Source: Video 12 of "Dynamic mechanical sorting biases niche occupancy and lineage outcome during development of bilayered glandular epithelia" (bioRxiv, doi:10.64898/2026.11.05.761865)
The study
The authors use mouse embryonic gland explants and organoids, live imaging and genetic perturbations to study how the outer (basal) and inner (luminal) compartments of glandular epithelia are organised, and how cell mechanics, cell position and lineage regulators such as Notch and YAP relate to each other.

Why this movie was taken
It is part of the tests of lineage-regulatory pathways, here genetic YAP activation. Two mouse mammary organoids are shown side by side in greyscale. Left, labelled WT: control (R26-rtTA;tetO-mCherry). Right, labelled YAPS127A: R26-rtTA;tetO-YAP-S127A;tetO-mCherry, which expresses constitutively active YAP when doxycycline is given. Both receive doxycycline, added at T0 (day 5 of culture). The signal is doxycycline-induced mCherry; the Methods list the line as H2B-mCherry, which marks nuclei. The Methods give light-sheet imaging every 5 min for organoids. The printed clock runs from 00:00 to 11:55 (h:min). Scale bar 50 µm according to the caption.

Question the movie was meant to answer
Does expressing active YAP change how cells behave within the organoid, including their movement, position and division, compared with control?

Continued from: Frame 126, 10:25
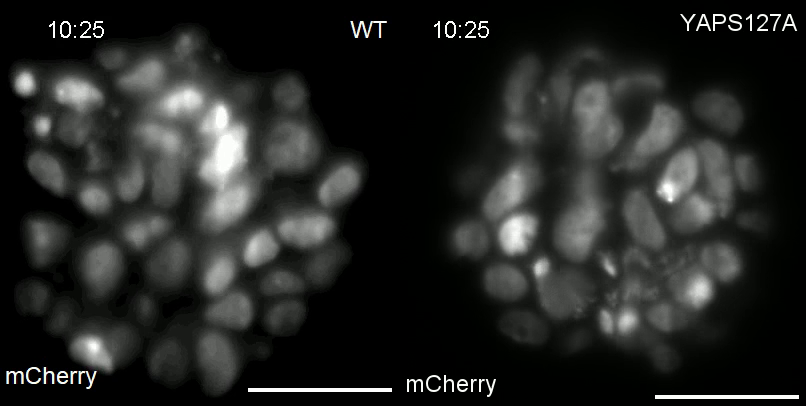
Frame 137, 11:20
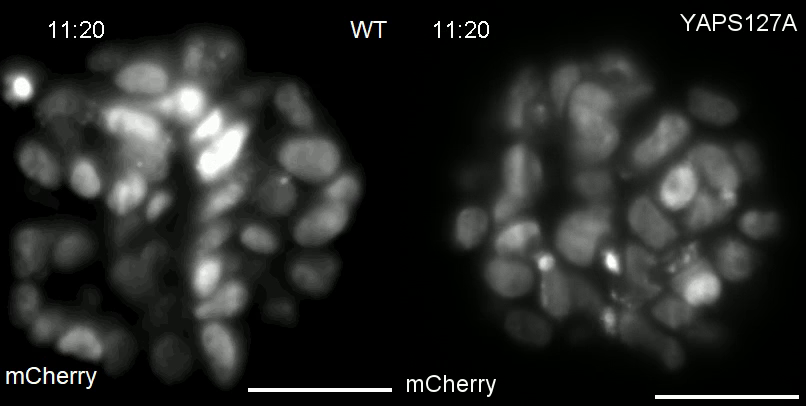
The control cells are parting again along a long, nucleus-poor cleft: central nuclei fade while elongated ones stack into a column along its far side by 11:20. Reopening after last interval's filling partly restores a fold or lumen, although rotation could bring the same structure back into plane. Nuclei also ring a smaller dark hollow on the lower flank. One of the two bright outer bodies stretches at 10:30 and is gone by about 10:35, but the other stays condensed at the margin, consistent with an extruded apoptotic corpse; a daughter nucleus would have decondensed. An irregular nucleus becomes a small compact profile by 10:45 and persists, from condensation or a changed section.

Most YAP-S127A cells hold their places. Of the paired compact bodies, the larger fades by about 11:00 and a dim round nucleus lies in its place, while its elongated partner persists, supporting debris over daughters. A nearby body becomes denser and brighter, probably another corpse. The bright-spotted nucleus loses its spot and looks ring-like by 11:20, perhaps around a nucleolus or vacuole, and the thin crescent disappears, so its hollow was transient or section-dependent. I see no clear division in either organoid.

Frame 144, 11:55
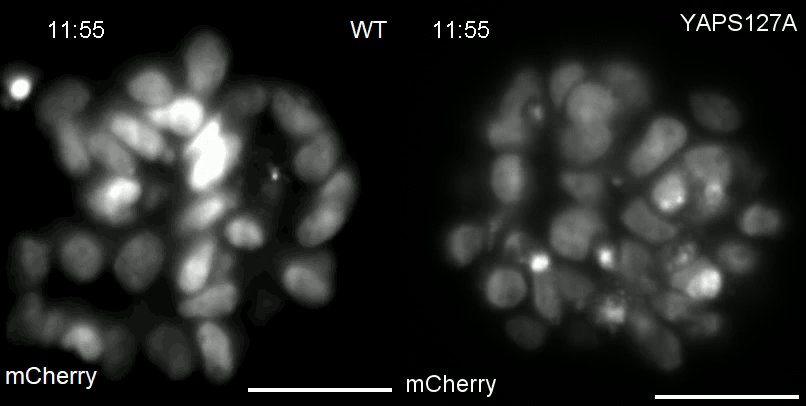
The control cells now enclose a rounded, nucleus-free space between the central column and the arc of nuclei along the outer flank. The dim nucleus inside fades by 11:40, leaving faint specks, one of which is bright again at 11:55. A small lumen holding debris fits, but the nucleus may simply have left the plane. Two very bright neighbours in the column slide together until they overlap, and on the opposite flank, nuclei fade as large round ones sharpen, so repacking through depth continues. The condensed body stays outside the margin.

Most YAP-S127A cells keep their places. One dense body shrinks while another brightens. At 11:45 the persistent elongated body among the lower specks gives way to a larger, bright ring with a dark centre, which is compact by 11:50 and irregular at 11:55. Debris or a fragmenting nucleus is likeliest, but condensed mitotic chromosomes are possible, and the movie ends too soon to tell.

Over the whole movie, control cells repack faster: with drift and in-plane rotation removed, local movement is about 0.08 nuclear diameters per 5 minutes against 0.05 with active YAP. Death-like features occur in both, and one clear division occurs, in the control. With one organoid each and one visible plane, the movie suggests, but cannot establish, that active YAP restrains rearrangement.

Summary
Mammary organoids keep a basal layer around luminal cells through adhesion, cortical tension and lineage regulators. YAP-S127A escapes the phosphorylation that normally helps hold YAP in the cytoplasm [PMC10466436], so it can drive TEAD target genes. Induced nuclear mCherry was already strong in both organoids at 00:00 and changed little over 12 hours, so this is probably not a pre-induction baseline.

The control cells stayed cohesive but kept repacking, with nuclei sliding past one another and entering or leaving the plane. A cleft opened at 02:55, partly filled by 04:05 and reopened by 11:20. By 11:55 cells ringed a rounded, nucleus-free space, possibly a lumen. One cell at the lower margin divided: its chromosomes condensed at 07:40, aligned by 07:45 and had separated by 07:55. One nucleus fragmented at 01:00-01:25, and another brightened and vanished at 10:10-10:20, both probably by apoptosis.

The YAP-S127A cells drifted together early, then mostly held their places, although nuclei shifted in depth around 09:10-09:40. Their organoid had a rounder outline by 02:55. One flank nucleus brightened at 04:55, compacted, then broke up by 06:40, probably by apoptosis. Dense bodies came and went, most clearly at 07:05-08:40, probably corpses or debris. I saw no clear division there.

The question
The movie answers this partly. For movement, it suggests that active YAP slows rearrangement. After correcting drift and in-plane rotation, the nuclear pattern one hour later correlated 0.56 with itself in the control and 0.68 with YAP-S127A, and residual local movement was about 1.7 times greater in the control. A companion movie of the study points the same way: the pattern was far better preserved with the LATS inhibitor TRULI (0.88 after an hour) than with DMSO (0.34), although that control may also have turned as a whole. Tilt, movement through depth and having one organoid per condition still prevent a firm conclusion.

For position, it gives no answer: without basal or luminal markers, I cannot assign layers or show a cell crossing between them. For division, the control shows one clear case and the YAP-S127A organoid none, apart from an ambiguous bright ring at 11:45. One event in one plane cannot show that the rates differ, and does not mean that active YAP stops division.

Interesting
1. The YAP-S127A organoid keeps a rounder outline, but its nuclei are only slightly rounder: about 39% of profiles are clearly elongated, against 45% in the control. Active YAP could alter tissue tension more than nuclear shape. Confidence is low, because starting shape and section angle differ. Three-dimensional segmentation across many organoids, with F-actin and phospho-myosin staining, would test it.

2. Compact debris recurs inside the YAP-S127A organoid, while one control body lies outside the margin from 10:25 to the end. Active YAP might change cell survival, corpse extrusion or clearance; mammary epithelial cells can themselves engulf dying neighbours [PMC3022573]. Debris was present from 00:00, so confidence in a YAP effect is low. Live caspase and membrane reporters, with or without TEAD inhibition, could separate these possibilities.

3. Some YAP-S127A nuclei arch around dark hollows, notably at 05:15, and one inner nucleus repeatedly notches and refills. Vacuoles or engulfed bodies could press on them. Confidence is moderate that indented profiles recur, low for the cause. Membrane and lysosome labels with full z-stacks would test this.

